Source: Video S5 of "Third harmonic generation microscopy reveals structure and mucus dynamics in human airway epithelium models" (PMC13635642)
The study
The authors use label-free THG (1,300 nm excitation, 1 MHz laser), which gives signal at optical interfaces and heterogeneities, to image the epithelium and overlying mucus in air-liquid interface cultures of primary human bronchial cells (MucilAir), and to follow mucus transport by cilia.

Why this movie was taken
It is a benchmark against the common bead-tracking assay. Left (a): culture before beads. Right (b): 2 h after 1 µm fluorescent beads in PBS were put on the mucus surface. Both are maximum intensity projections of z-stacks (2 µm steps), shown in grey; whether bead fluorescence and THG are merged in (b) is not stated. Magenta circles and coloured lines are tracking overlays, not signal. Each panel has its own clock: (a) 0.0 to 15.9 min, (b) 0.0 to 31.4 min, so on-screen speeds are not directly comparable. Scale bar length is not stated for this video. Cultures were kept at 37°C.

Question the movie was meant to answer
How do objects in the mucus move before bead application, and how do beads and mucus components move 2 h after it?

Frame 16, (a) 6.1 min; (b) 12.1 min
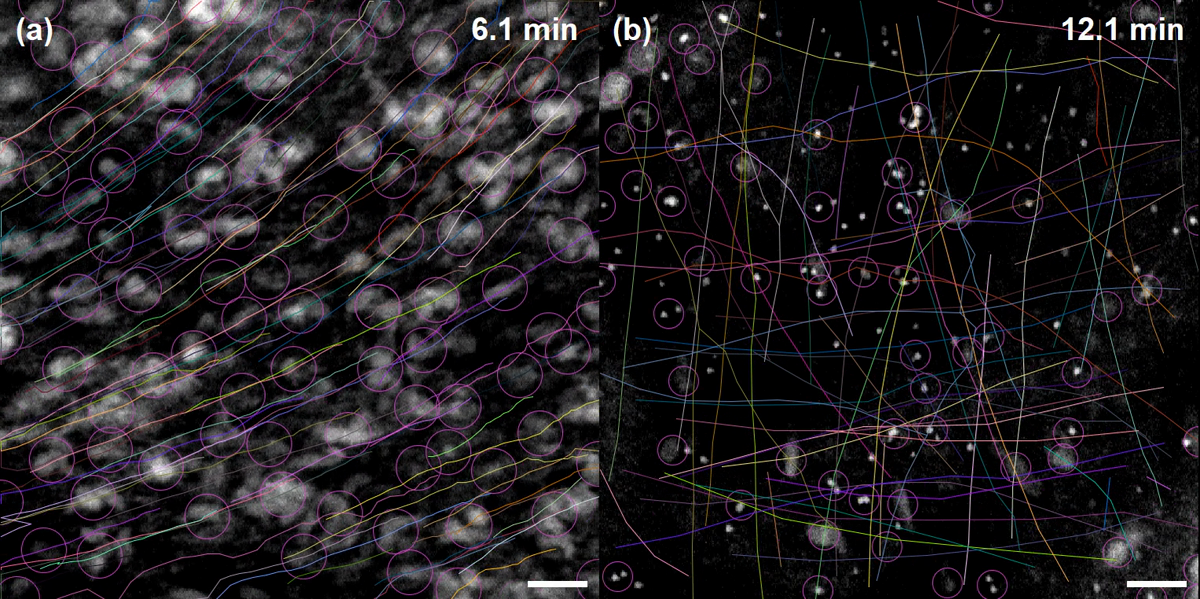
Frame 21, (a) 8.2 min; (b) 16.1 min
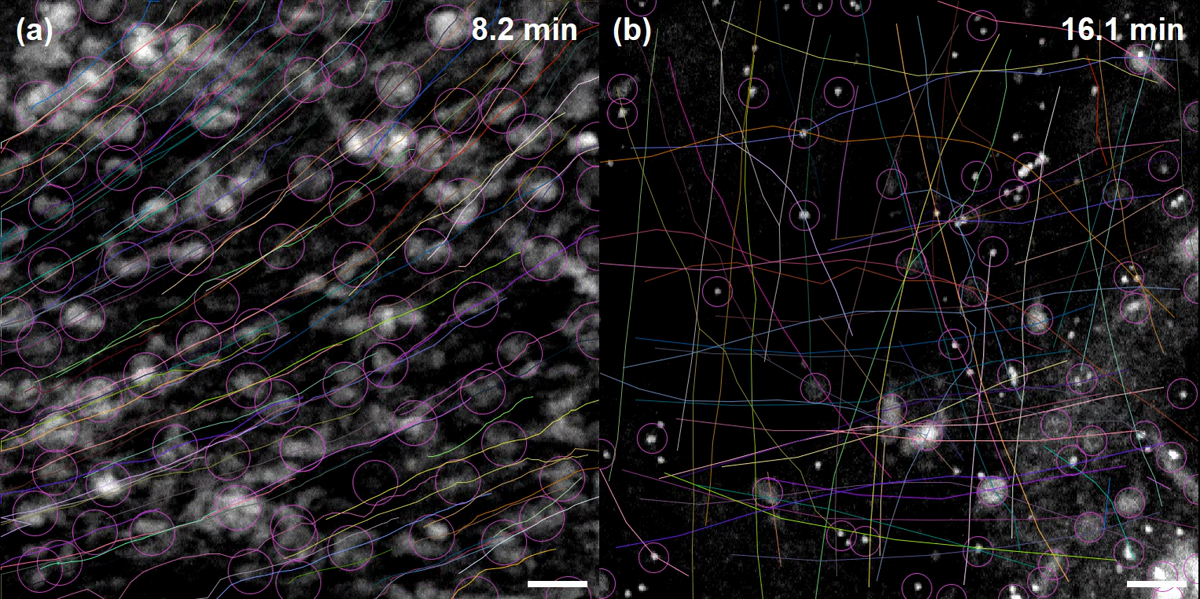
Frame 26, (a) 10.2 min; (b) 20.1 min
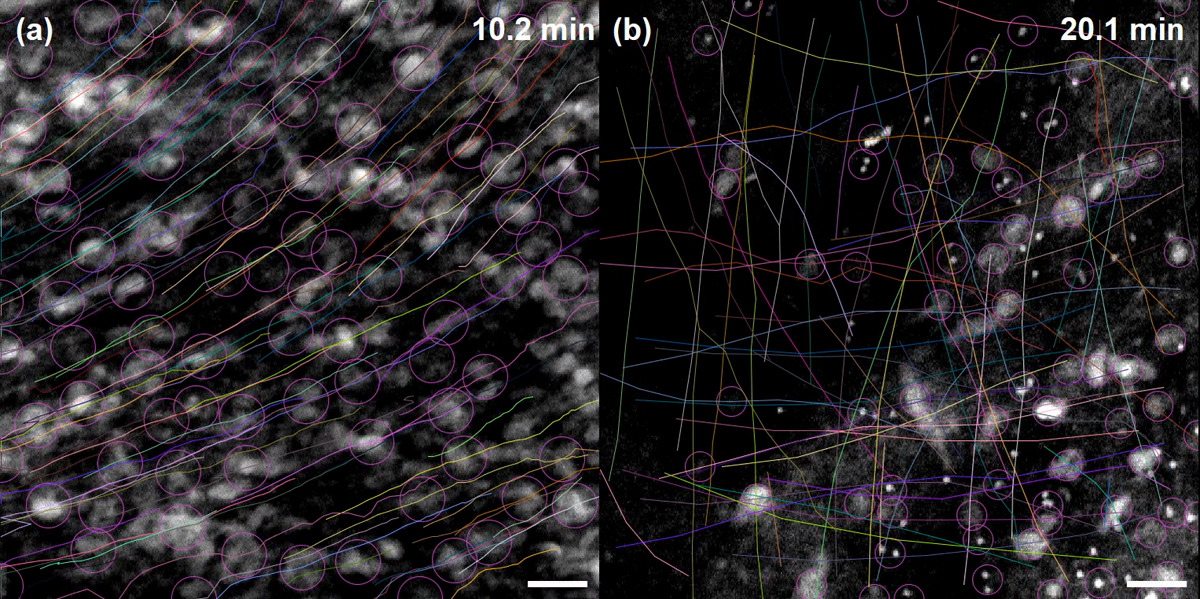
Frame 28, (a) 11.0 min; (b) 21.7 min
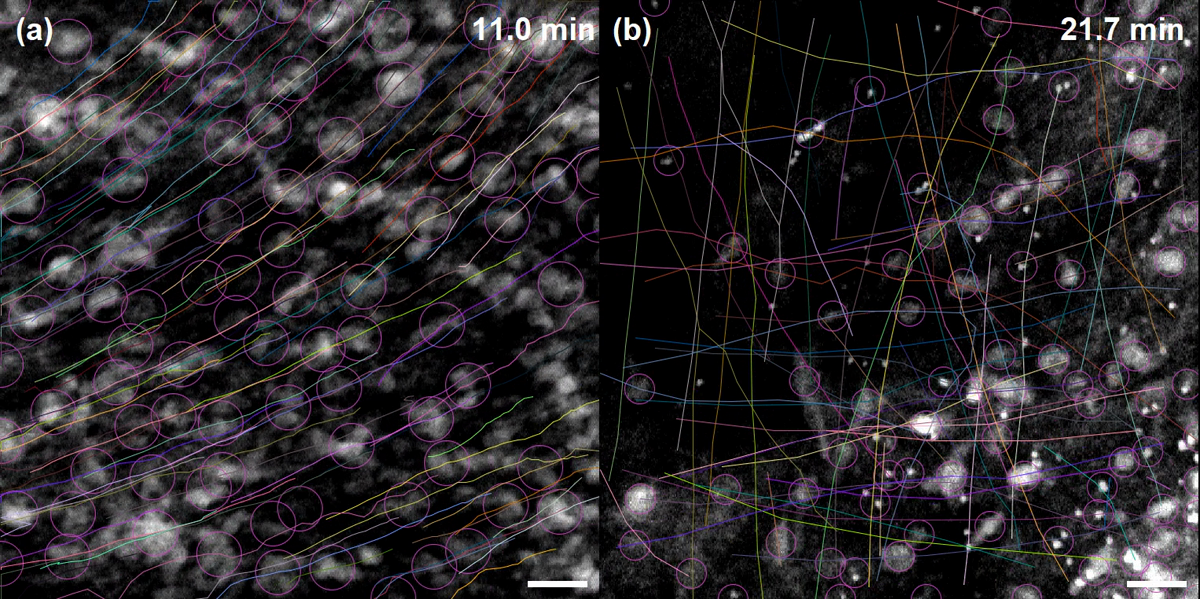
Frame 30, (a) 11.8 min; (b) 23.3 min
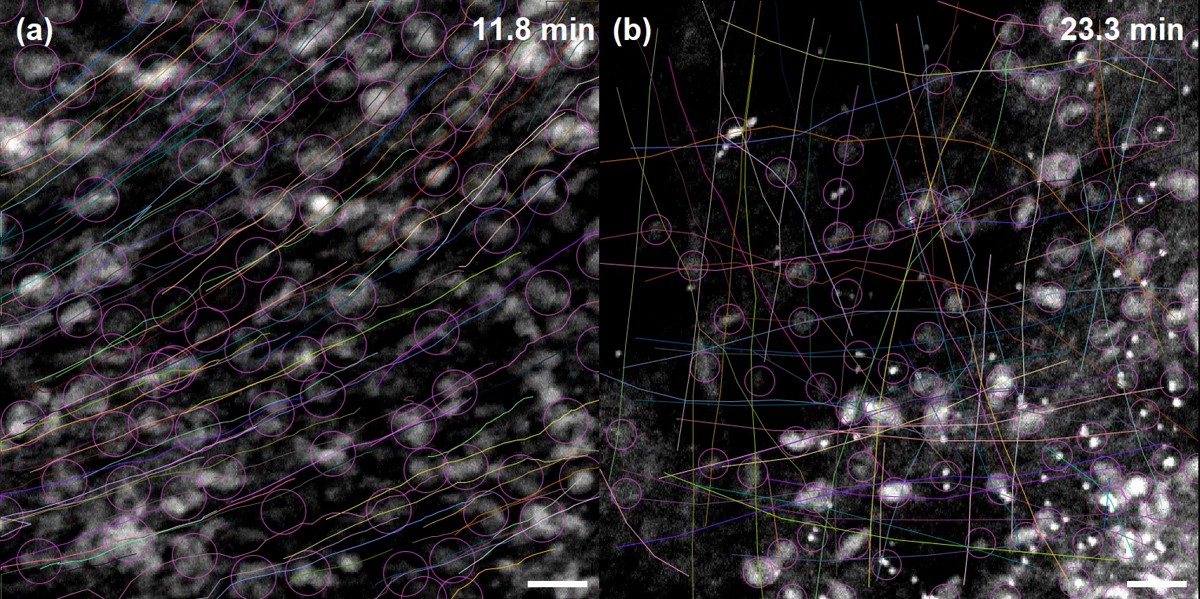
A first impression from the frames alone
Transport turns by up to about 100 degrees as a dense mucus patch arrives over the same epithelium. Seen: one current swings from diagonal to sideways at about 13-17 min, as haze and clumps enter. It then dominates, swings a further 20 degrees or so at every position, and swings back. Known: ciliary beat axes are not expected to reorient this far within minutes. Inference: a cohesive mucus raft, pulled or steered from outside the field, overrides local ciliary direction. If so, heading at one site reports the raft's wider force balance rather than the cilia beneath it. This goes beyond the simple picture of particles reporting local beat direction.

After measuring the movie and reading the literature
Mucus flow swings about 95° after bead application
Two hours after bead fluid was added to one human airway culture, one of two crossing streams of drifting beads and debris swung its direction by roughly 95° within about 15 minutes, in clear fluid as well as under dense mucus; the cause was not seen.

What could not be tested comes first: panel (b) has no depth information, no imaged cilia and no fixed landmark, and it is one culture. The cause of the turn is therefore inferred.

The tangle of tracks after bead application is in fact ordered. With the drawn overlay removed, the authors' spot circles and my own spot detection both show two coherent streams crossing in the same view. The slower one, A, starts up and slightly left; the faster one, B, goes straight up.

The turn is real. Stream A heads at 105° at frames 9-11, 112° by frames 13-15, 171° at frame 22, 188° at frame 24 and 200° at frames 29-30, then returns to 187°: about 95° from lowest to highest, mostly between 11 and 18.5 min. Among A objects followed from frames 14-22, 11 of 17 turn counterclockwise by 12-37°, 2 turn the other way and 4 do neither; before frame 10, none of 26 does. No object makes the whole swing, so newly arriving material supplies much of it. The paired movie before beads holds 203-216°, and the 20 h movie holds 158-165°.

The first reader's cause is only partly supported. The dense mass does enter as the turn starts, and the right side turns first. But clear areas turn too (153°, n=11, at frames 20-21), the main swing is over before haze covers most of the field, and haze adds nothing to position and time, though that test is weak. Late compact spots, probably beads, travel 50-60° away from the clumps.

After the turn, A moves nearly as a rotating solid, about 2.6° per minute, with little strain at frames 29-36. During the turn it is not rigid, and its rotation centre cannot be located. Steady rotation would also bend tracks the opposite way. I therefore withdraw the idea that a swirl centre was shown passing by. An unsteady, layered flow in the added liquid is my leading reading at about 45%; a raft steering from outside (30%) and bulk fluid or sample movement (20%) remain open. The last is favoured by B turning in the same period (4 of 6 tracks), though B's identity across frames 19-20 is insecure. Rapid cilia reorientation is unlikely: the published maximum is 35-40° per day.

The paper reports disorganized, multidirectional motion after beads, blames the application, and cites N = 3 samples. It does not describe the ordered streams or the swing. Near-rigid mucus swirls are known, most closely in PMC5799192. What is left is a timed swing in one culture, useful mainly as a caution for bead assays soon after wetting. The original depth stacks, with the epithelium as reference, would settle it.

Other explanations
1. First reader's raft that pulls or steers flow from outside the field, about 30% (overlaps with the best explanation). For: haze enters as the turn starts, from the side that turns first; hazy windows lead clear ones slightly; A ends as a near-rigid rotating body. Against: haze does not predict heading beyond position and time (-0.8±1.6, weak test); clear areas turn before they are covered; late compact spots stay 50-60° off the clumps. 'Overrides local ciliary direction' is untested.

2. Bulk fluid, meniscus or slow sample movement added to every layer, about 20%. For: A and B vertical velocities correlate at 0.93, horizontal at 0.77; both streams' tracks turn counterclockwise in the same period (11 of 17 and 4 of 6). Against: B's identity is unsure across fr 19-20; A minus B varies from about 23 to 64 px/frame; a uniform shift gives no rotation gradient; stage drift near 0.4 µm/s for many minutes would be extreme. Cannot be excluded.

3. Cilia reorienting with the mucus, under 5%: published maximum is 35-40° in 24 h; not imaged here.

4. Tracking or overlay artefact, under 2%: independent compact-spot detection gives both early streams and a weaker leftward one later.

5. Replacement of one stream by another as the whole story: unlikely, since 11 of 17 objects turn themselves, but replacement clearly contributes because none turns 95°.

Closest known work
PMC5799192 (opened, passages) is the nearest: human bronchial cultures, mucus and 1 µm bead swirls, often rigid-body-like. Same: near-rigid swirling. Differs: swirls match circular order of the cilia below; no swing at one site over minutes in the passages read.

PMC7242329 (opened, passages): cilia align with mucus flow by at most 35-40° in 24 h, and cilia need not locally beat along the mucus flow. Same: heading and local beat can differ. Differs: slow, steady flow.

PMC4975472 (opened, passages): mucus hurricane model with velocity roughly linear in radius. Differs: fixed axis.

PMC13635642 (source, opened): same movie, 'multidirectional' only.

PMC10661087 (abstract opening only): strand orientation, not transport heading.

What is left as new: the timed 95° swing at one site, with two ordered crossing streams, in one culture. Ten searches (33 and the two beside them) were limited to titles and abstracts of open papers, so absence is weak evidence.

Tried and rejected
Displacement voting on uncleaned frames: tracks the static overlay. Linking all spots without a brightness limit: null too high after fr 18. My earlier claim that a swirl centre drifts past during the turn: withdrawn, centre unresolved in fr 16-24; only a leftward shift between fr 25-28 and 29-36 has separate intervals (x 0.6 [-1.4,2.1] to -6.4 [-18.8,-2.4]). Rigid rotation during the turn: not supported, strain too large. Fixed extra velocity in both streams: difference varies too much. Object size as a fixed stream label: A is mostly compact early, clumps late. Compact spots alone at fr 19-20 give no convincing leftward stream. Stage drift: not testable. Source text was read beside the first measurement, earlier than asked.

